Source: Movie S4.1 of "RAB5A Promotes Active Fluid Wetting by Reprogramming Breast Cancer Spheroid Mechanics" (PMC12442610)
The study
The authors place spheroids of human MCF10.DCIS.com breast carcinoma cells (about 250 cells each at seeding in the standard protocol) on matrix-coated surfaces, and test what a high level of the endosomal protein RAB5A does to how the spheroids interact with the surface, which they treat as a droplet-like "wetting" problem. RAB5A expression is switched on with doxycycline; the control cells carry an empty vector (EV).

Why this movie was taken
It is part of the work on the cytoskeleton at the edge and core of the cell group. Left panel: EV control. Right panel: RAB5A-expressing. Red: actin, live-stained with SPY650-FastAct. Blue: nuclei. The substrate is fibronectin-coated glass. The printed clock runs from 0 to 720 min over 73 frames, so about 10 min per frame. Scale bar 50 µm. The exact focal plane and the delay between seeding and the first frame are not stated for this movie.

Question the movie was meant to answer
How is actin organised in the cell group over time, particularly at its outer edge, and does this differ between EV and RAB5A-expressing spheroids?

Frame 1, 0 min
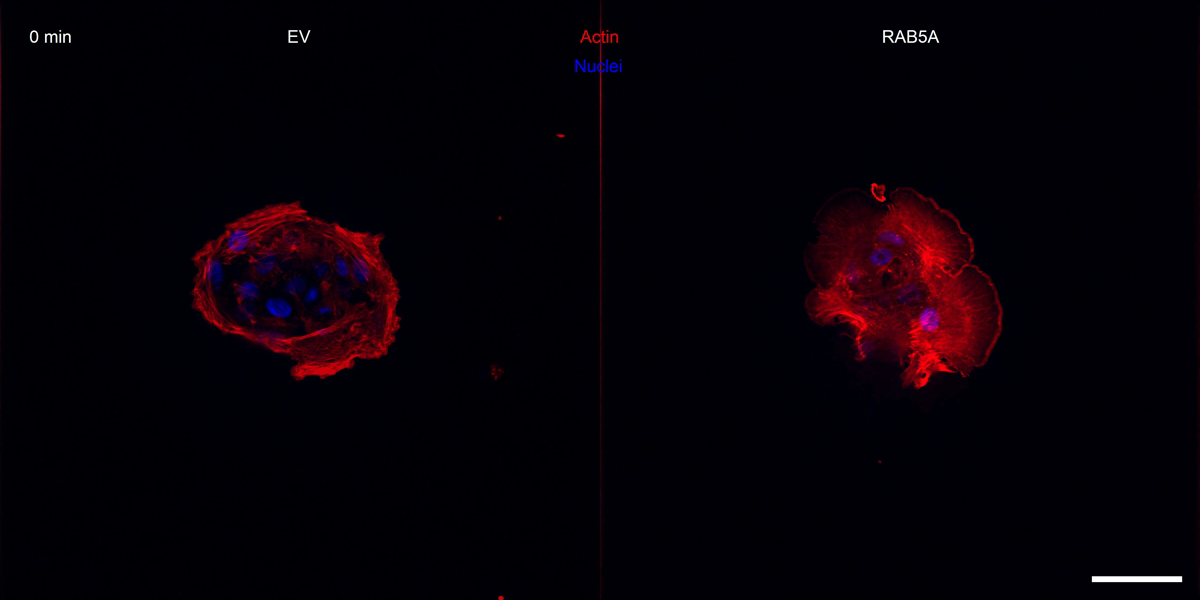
Each spheroid is a cohesive cluster of breast carcinoma cells meeting a fibronectin-coated surface, and its spreading depends on a contest. Integrin adhesion and Rac–Arp2/3-driven actin assembly push edge cells outward, while cadherin junctions and actomyosin tension hold the group together. RAB5A, which governs early endosomes, can shift this balance: in other work, raising it increases endocytic traffic of receptors and adhesion proteins, promotes Rac-dependent protrusion and mobilises jammed epithelia. The experiment asks whether it reorganises actin at the spheroid's edge.

Both groups have already attached, and their edges differ. The EV cells have gathered actin into thick bundles running along the perimeter, nearly enclosing an actin-poor core with many nuclei, with only short, ragged protrusions outside. Such an arrangement probably acts as a contractile belt resisting spreading, though myosin and tension are not shown. The RAB5A cells instead extend broad, fan-shaped lamellipodia, each with a thin actin-rich front and radial fibres behind it, as expected from branched assembly at the membrane coupled to adhesions. Protrusion is uneven: elsewhere on the margin, dense actin bundles border concave edges, perhaps where cells pull or retract. The two footprints are similar in size, about 110 µm across, so the initial difference lies in edge architecture more than area.

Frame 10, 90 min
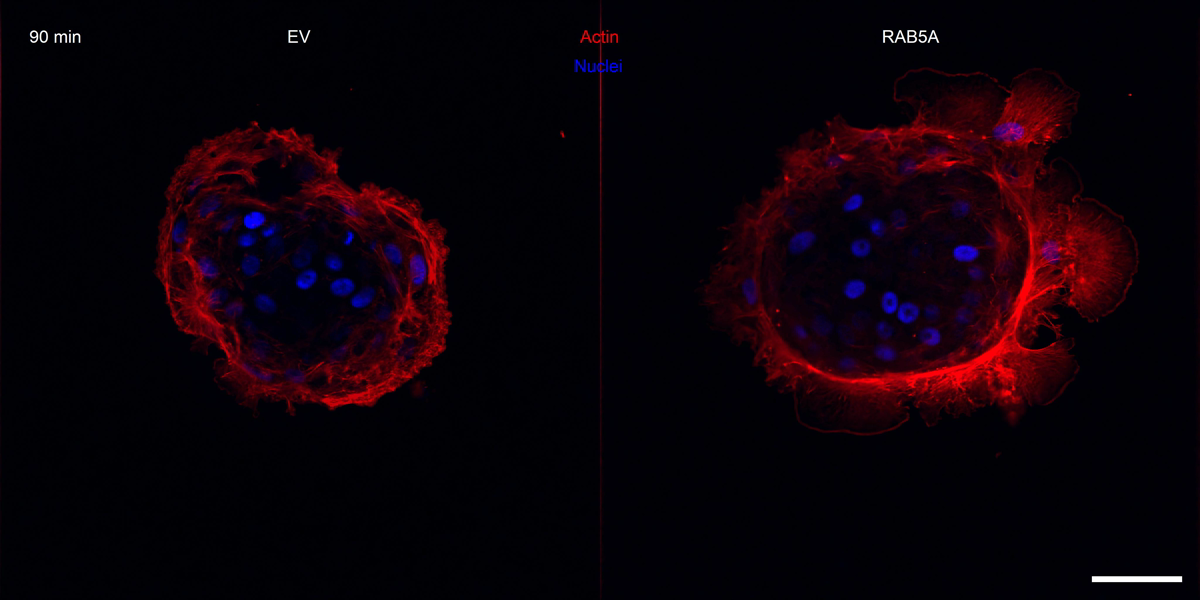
The RAB5A spheroid is spreading faster than the control, growing from about 110 to 200–240 µm across including protrusions, while EV reaches about 165 µm. This pace probably combines edge traction with cells descending from the spheroid: many more nuclei enter the RAB5A core's imaged plane, though its height is not shown.

By 10–20 min the RAB5A cells have assembled an actin ring around an actin-poor core. It thickens unevenly and roughly doubles in diameter, so my earlier reading of a perimeter belt as a brake on spreading, and as an EV feature, was too simple. Lamellipodial cells sit outside this ring and radial fibres run back toward it, probably transmitting traction to the group. One lamellipodium persists throughout; others withdraw and reappear elsewhere.

In EV, the actin-rich rim advances ahead of the core, opening crescent gaps by 20–40 min. The lower-right gap fills with actin-rich cells by 60–70 min and the left one narrows, but a fresh gap opens beneath the upper rim by 90 min, so rim and core keep advancing out of step. Its margin remains ragged, without broad fans.

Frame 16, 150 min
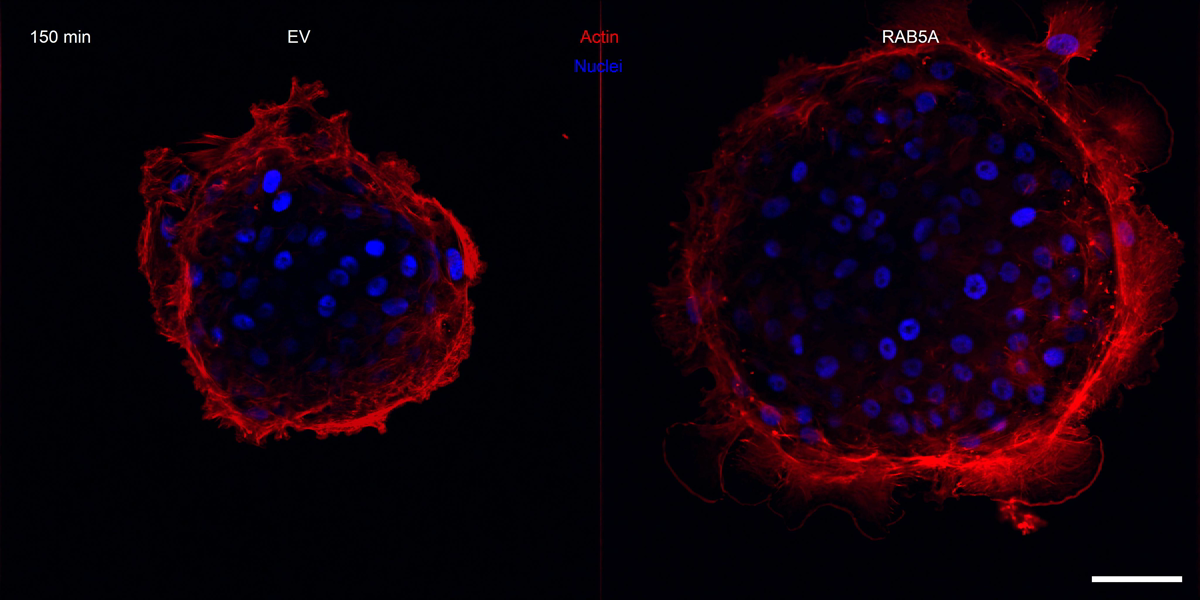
The RAB5A group is spreading by widening its actin ring: the enclosed core grows from about 150 to 220 µm across in an hour, roughly doubling in area. Since the ring lengthens while remaining nearly continuous, its cells are probably adding or sliding filaments as protruding neighbours pull it outward; it does not block spreading. The dense lower cable loosens into several strands. Many more nuclei fill the core, too many for division in an hour, so upper cells are probably settling as the spheroid flattens, although a focal shift could contribute.

Lamellipodia keep turning over, while one lead cell moves its nucleus over 50 µm outward. By 140–150 min a narrow, actin-poor strip with actin puncta lies just inside part of the ring, perhaps where edge cells outrun the core.

EV reaches only 190–200 µm, filling its concave notch and also bounding a rounder core with actin, but its protrusions stay short and spiky. Strands of actin divide its upper gap from about 120 min and the gap then shrinks, probably as cells close the space between rim and core.

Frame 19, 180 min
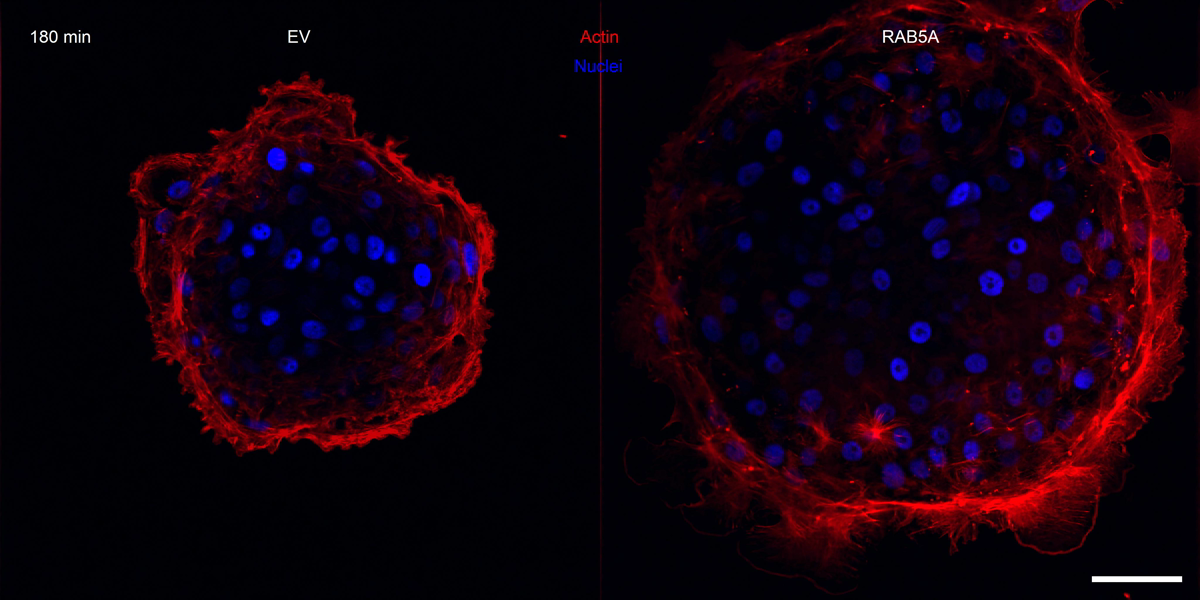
The RAB5A group is still dilating its actin ring without breaking it. The enclosed core grows from about 220 to 270 µm in 30 min, gaining nearly half its area, while the cable on the right splits into parallel strands. As this ring advances, the lower-right lamellipodium keeps its radial fibres but extends less far beyond it, so the body of the group is catching up with its front. Other lamellipodia thin or withdraw.

Inner cells near the lower margin now assemble actin too. Short fibres appear, and a star-shaped focus faint at 170 min is bright by 180, with a smaller one beside it. These may be contractile nodes, newly substrate-attached cells or neighbours closing around an extruded cell; actin alone cannot separate these. Puncta persist inside the ring, but nuclei now lie among them, suggesting followers are filling that strip.

EV widens only to about 200 µm. Its ragged upper protrusion consolidates into a rounded, actin-lined lobe, leaving a thick margin with short spikes and no broad lamellipodia.

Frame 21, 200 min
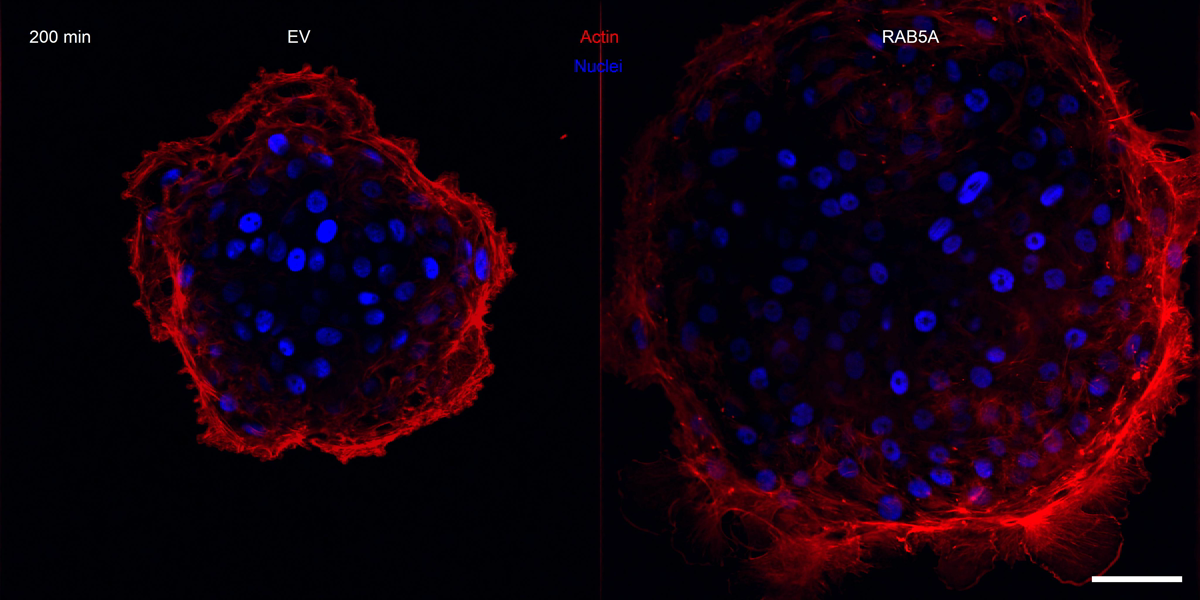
The RAB5A group is still pulling its actin ring outward, from about 270 to 290–295 µm across. The lower-right lamellipodium keeps pace, and its radial fibres now converge on a bright knot in the ring. This suggests that its pull is transmitted into the cable, though force is not measured. A broad, faint lamellipodium has also spread at the lower left.

Behind the ring, inner cells are remodelling actin quickly. The star-shaped focus shrinks to a short streak by 190 min and is gone by 200, so it was a transient assembly; a brief contractile node now seems likelier than a lasting adhesion site. Fine actin meanwhile becomes more visible across the lower-right core and in a new upper patch, probably as followers build basal cytoskeleton on fibronectin.

EV widens to about 215 µm by local bulging. Its upper lobe broadens into an actin-lined arch, opening an actin-poor crescent behind it, while the lower margin acquires a small notch. The edge therefore advances unevenly, still without broad lamellipodia.

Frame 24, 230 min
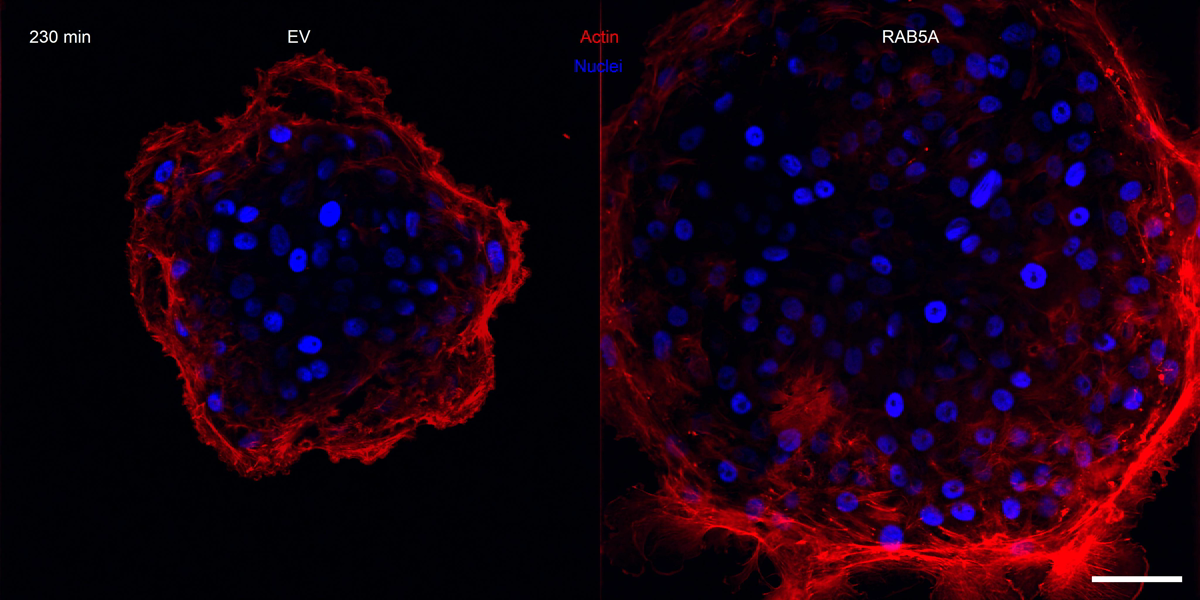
The RAB5A group keeps dilating its actin ring, now at least 310 µm across and reaching the field edges. The lower-right fan persists, its radial fibres still meeting the bright knot in the ring, although its front is leaving the field. Just beside it, a smooth lamellipodium present at 220 min has become a short, ragged fringe by 230. The faint lower-left lamellipodium thins while neighbouring edge cells form thick strands. Protrusions are therefore still turning over locally, while the ring remains nearly continuous.

Inner cells are also building actin. A frayed patch about 35 µm wide, faint at 220 min, stands out in the lower core by 230, more than can be explained by the one-third brightening of both RAB5A labels in this view. It may be a follower cell spreading on fibronectin beneath its neighbours, since it lies far from the free edge. New star-shaped foci at 210 min vanish within 10–20 min, supporting brief assembly rather than lasting adhesion sites.

EV spreads mainly along one axis, to about 240 µm, by pushing out lobes. Its lower margin loosens into a wider actin meshwork, but the upper and left gaps persist and the edge remains spiky.

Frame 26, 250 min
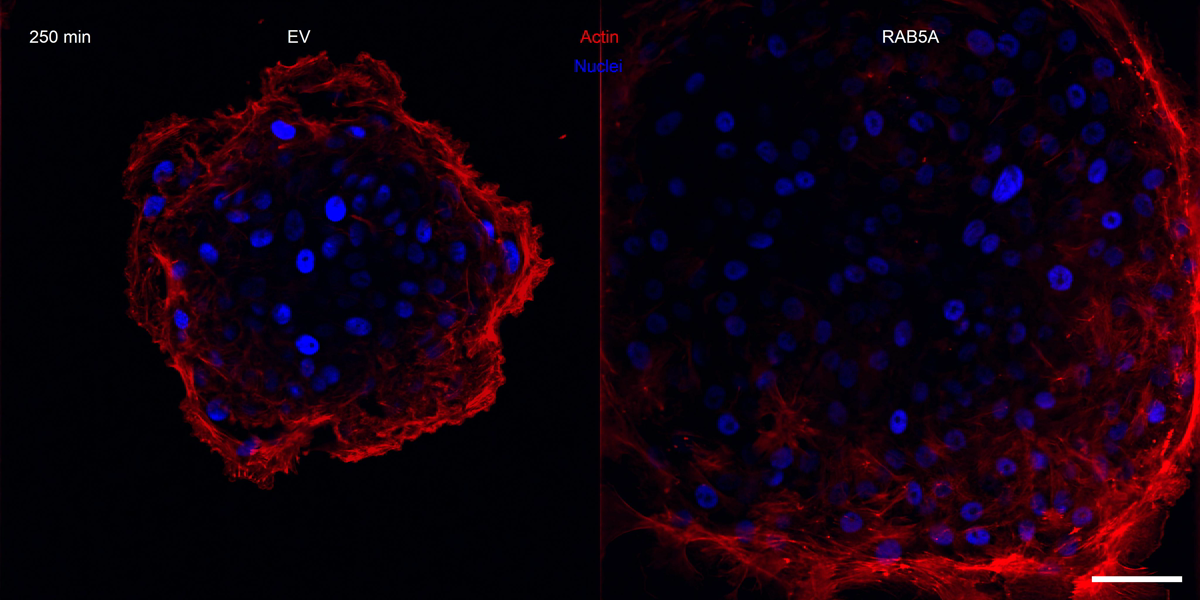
The RAB5A group is now spreading as a whole sheet, with its interior stretching as well as its edge advancing. Nuclei across the core separate by about 12% sideways and 10% from top to bottom in 20 min, whereas EV's core stretches by only about 2%. RAB5A followers are therefore carried outward with the ring, probably pulled through junctions, though flattening from above could also push them. The ring leaves the field on the left, so its width can no longer be measured.

At the lower right, the ragged fringe gives way to a smoother lamellipodium. Inner actin fibres persist across the lower and right core. The frayed patch becomes a radiating star by 240 min and is looser but still present at 250; its radial fibres make a contractile assembly likelier than my spreading-follower reading. Both labels merely fall back from their brighter level at 230 min, so I do not read the dimming as ring weakening.

EV bulges only about 13 µm on its right and extends a lower-left lobe containing nuclei, deepening the notch beside it.

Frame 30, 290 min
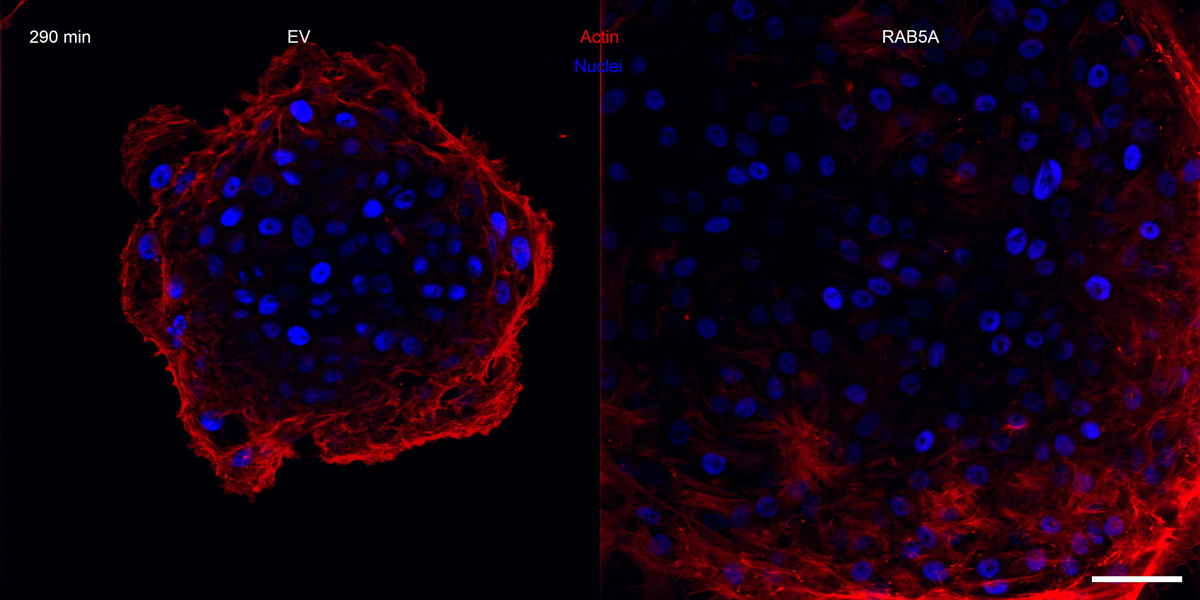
The RAB5A group is now a sheet stretching in all directions. Its nuclei separate by about 20% from left to right and 14% from top to bottom in 40 min, so followers are still carried outward with the edge, at nearly the same pace as before. The lower-right lamellipodium leaves the field around 270 min. By 290 only ring segments and a small cell-free notch with thin actin beside it, at the lower left, remain in view, so front and ring can no longer be judged as wholes.

Behind them, follower cells keep a broad meshwork of actin fibres in the lower and right core, probably basal cytoskeleton gripping fibronectin. The radiating star re-brightens by 270 min and persists to 290, so it is a sustained assembly, unlike the foci that came and went within 10–20 min.

EV spreads more slowly. Its footprint gains about 9% in 40 min, with the width held near 245 µm while the upper and lower margins move farther apart. Its cells also consolidate: nuclei move into the upper lobe, narrowing its actin-poor gap, and the right margin smooths into a denser bundle. The lower notch and left gaps persist.

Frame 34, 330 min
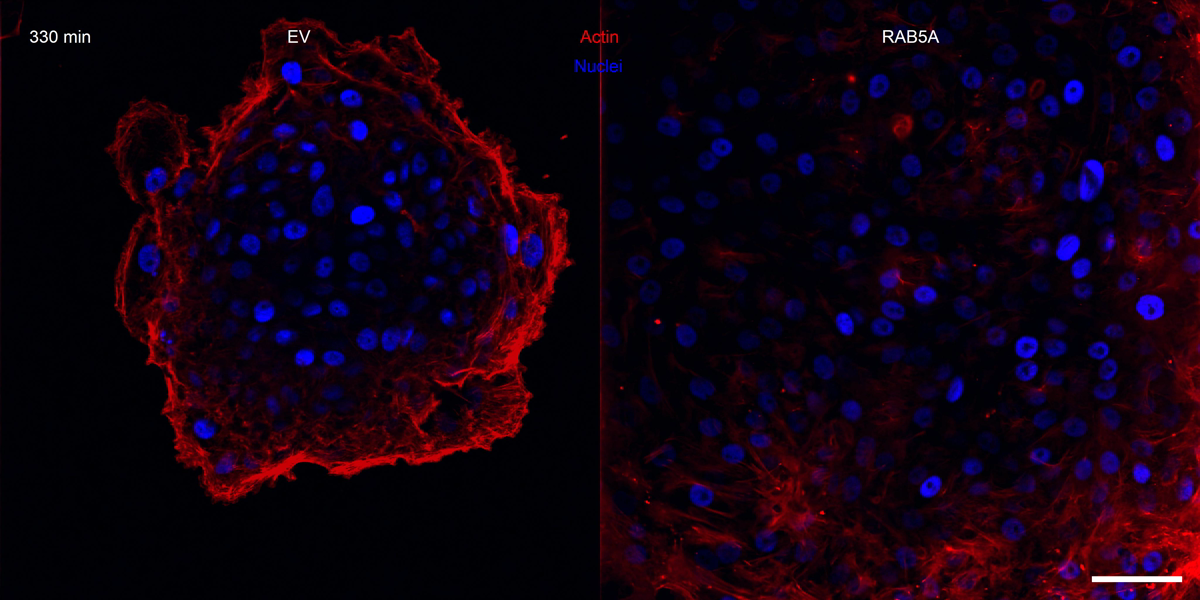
The RAB5A group is still spreading as a connected sheet, and its interior keeps stretching. Nuclei separate by about 16% sideways and 13% from top to bottom in 40 min, slightly less than before. Neighbouring nuclei largely travel together, so local junctions probably hold while cells flatten or lengthen. At the lower left, cells close around the remaining notch to leave a round gap by 300 min; it and the last ring segments then leave the field, so edge actin cannot be assessed. Inner cells keep building fine basal fibres; the lower star loosens into separate fibres while drifting with nearby nuclei, so it is carried by moving cells rather than fixed to one substrate spot. Small actin foci flare higher up, and a faint patch becomes a hollow, nucleus-sized ring by 330 min, with no nucleus inside it at this plane; it may be a small contractile structure or the rim of a rounded cell.

EV quickens, its footprint gaining about 11% and its width reaching 260 µm. Its lower notch fills by 320–330 min, leaving a nearly continuous actin-lined margin, perhaps through protrusion and cable tension. An upper-left cell spreads beyond that margin and opens its protrusion into an actin-lined loop by 320 min. An actin-poor pocket opens behind the lower-right edge, while the left gaps persist.

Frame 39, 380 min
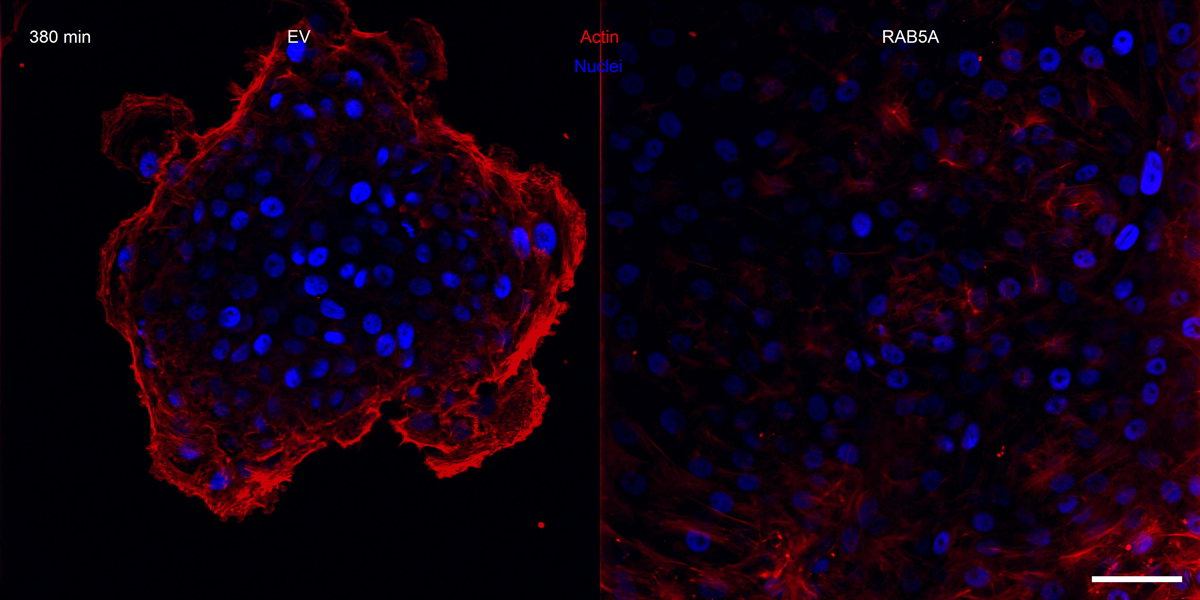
The RAB5A group is still spreading by stretching its interior. A nucleus near the centre barely moves, while nuclei toward the right travel 25–35 µm outward and those on the left go the other way, so displacement grows with distance. Followers are also building actin more widely. In the upper and right core, a swirl of fibres curls around a dark gap by 350 min, then breaks into small foci by 370, while other fibre bundles flare nearby. The hollow ring becomes a star of radiating fibres by 380, so extrusion now looks less likely than remodelling of a basal or cortical network. The lower star disperses into puncta.

EV widens to about 270 µm but remains lobed. Its left arc merges with the body, closing that gap. At the lower edge, the actin bundle bridging two lobes shows a nick by 360 min and a break by 370; the margin beside the break then springs back about 30 µm by 380, opening a deep notch. This rapid recoil is what a bundle under tension would do when it parts or loses adhesion, though force is not shown. The lower-right pocket, largest at 360 min, closes meanwhile.

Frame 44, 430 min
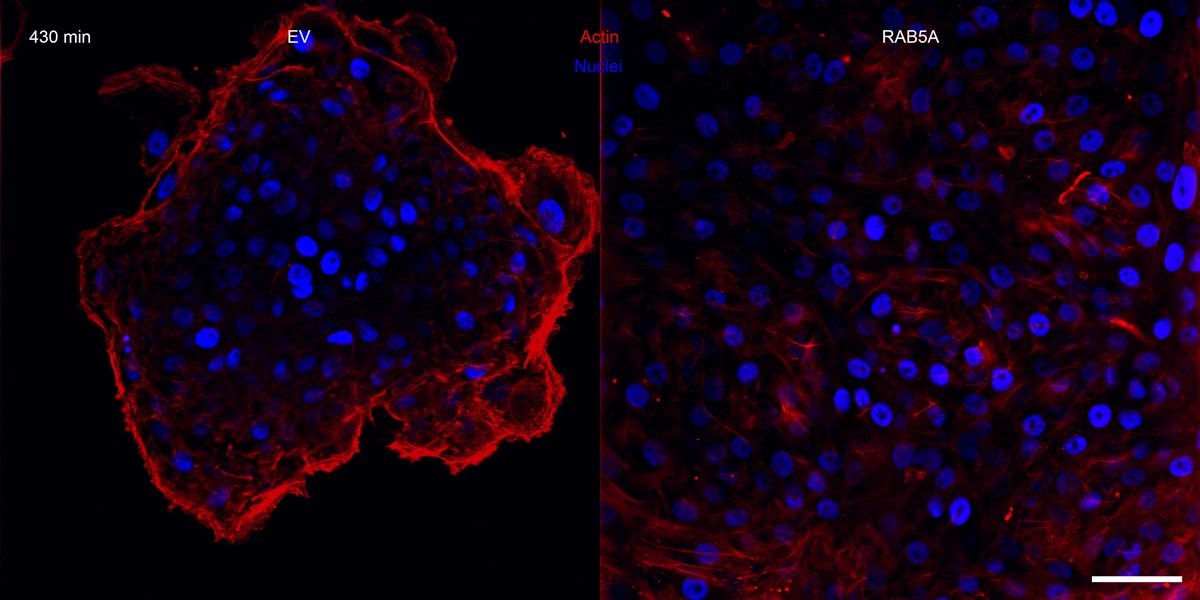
The RAB5A sheet is still stretching outward, perhaps less evenly. A nucleus near the centre shifts only about 7 µm, while nuclei to the right and lower right travel about 27–30 µm and one below it about 42 µm. Its separation from that lower nucleus grows by roughly a quarter, but from one to the right by only about 14% in 50 min, less than earlier horizontal stretching. Inner cells keep remodelling actin: the upper star disperses, curved fibres on the right give way to a thick bar by 430, and another streak sharpens nearby. These may be local contractile bundles, although focal changes brighten both labels at 390 and 430.

EV widens to about 290 µm. Its lower-right lobe rejoins the body by 400 min, leaving a shallower notch, so any retraction there was reversible. The upper-right rim condenses into a smooth cable and the lower-left margin straightens, consistent with tension. One right-hand cell bulges outside this cable, which therefore does not confine every edge cell.

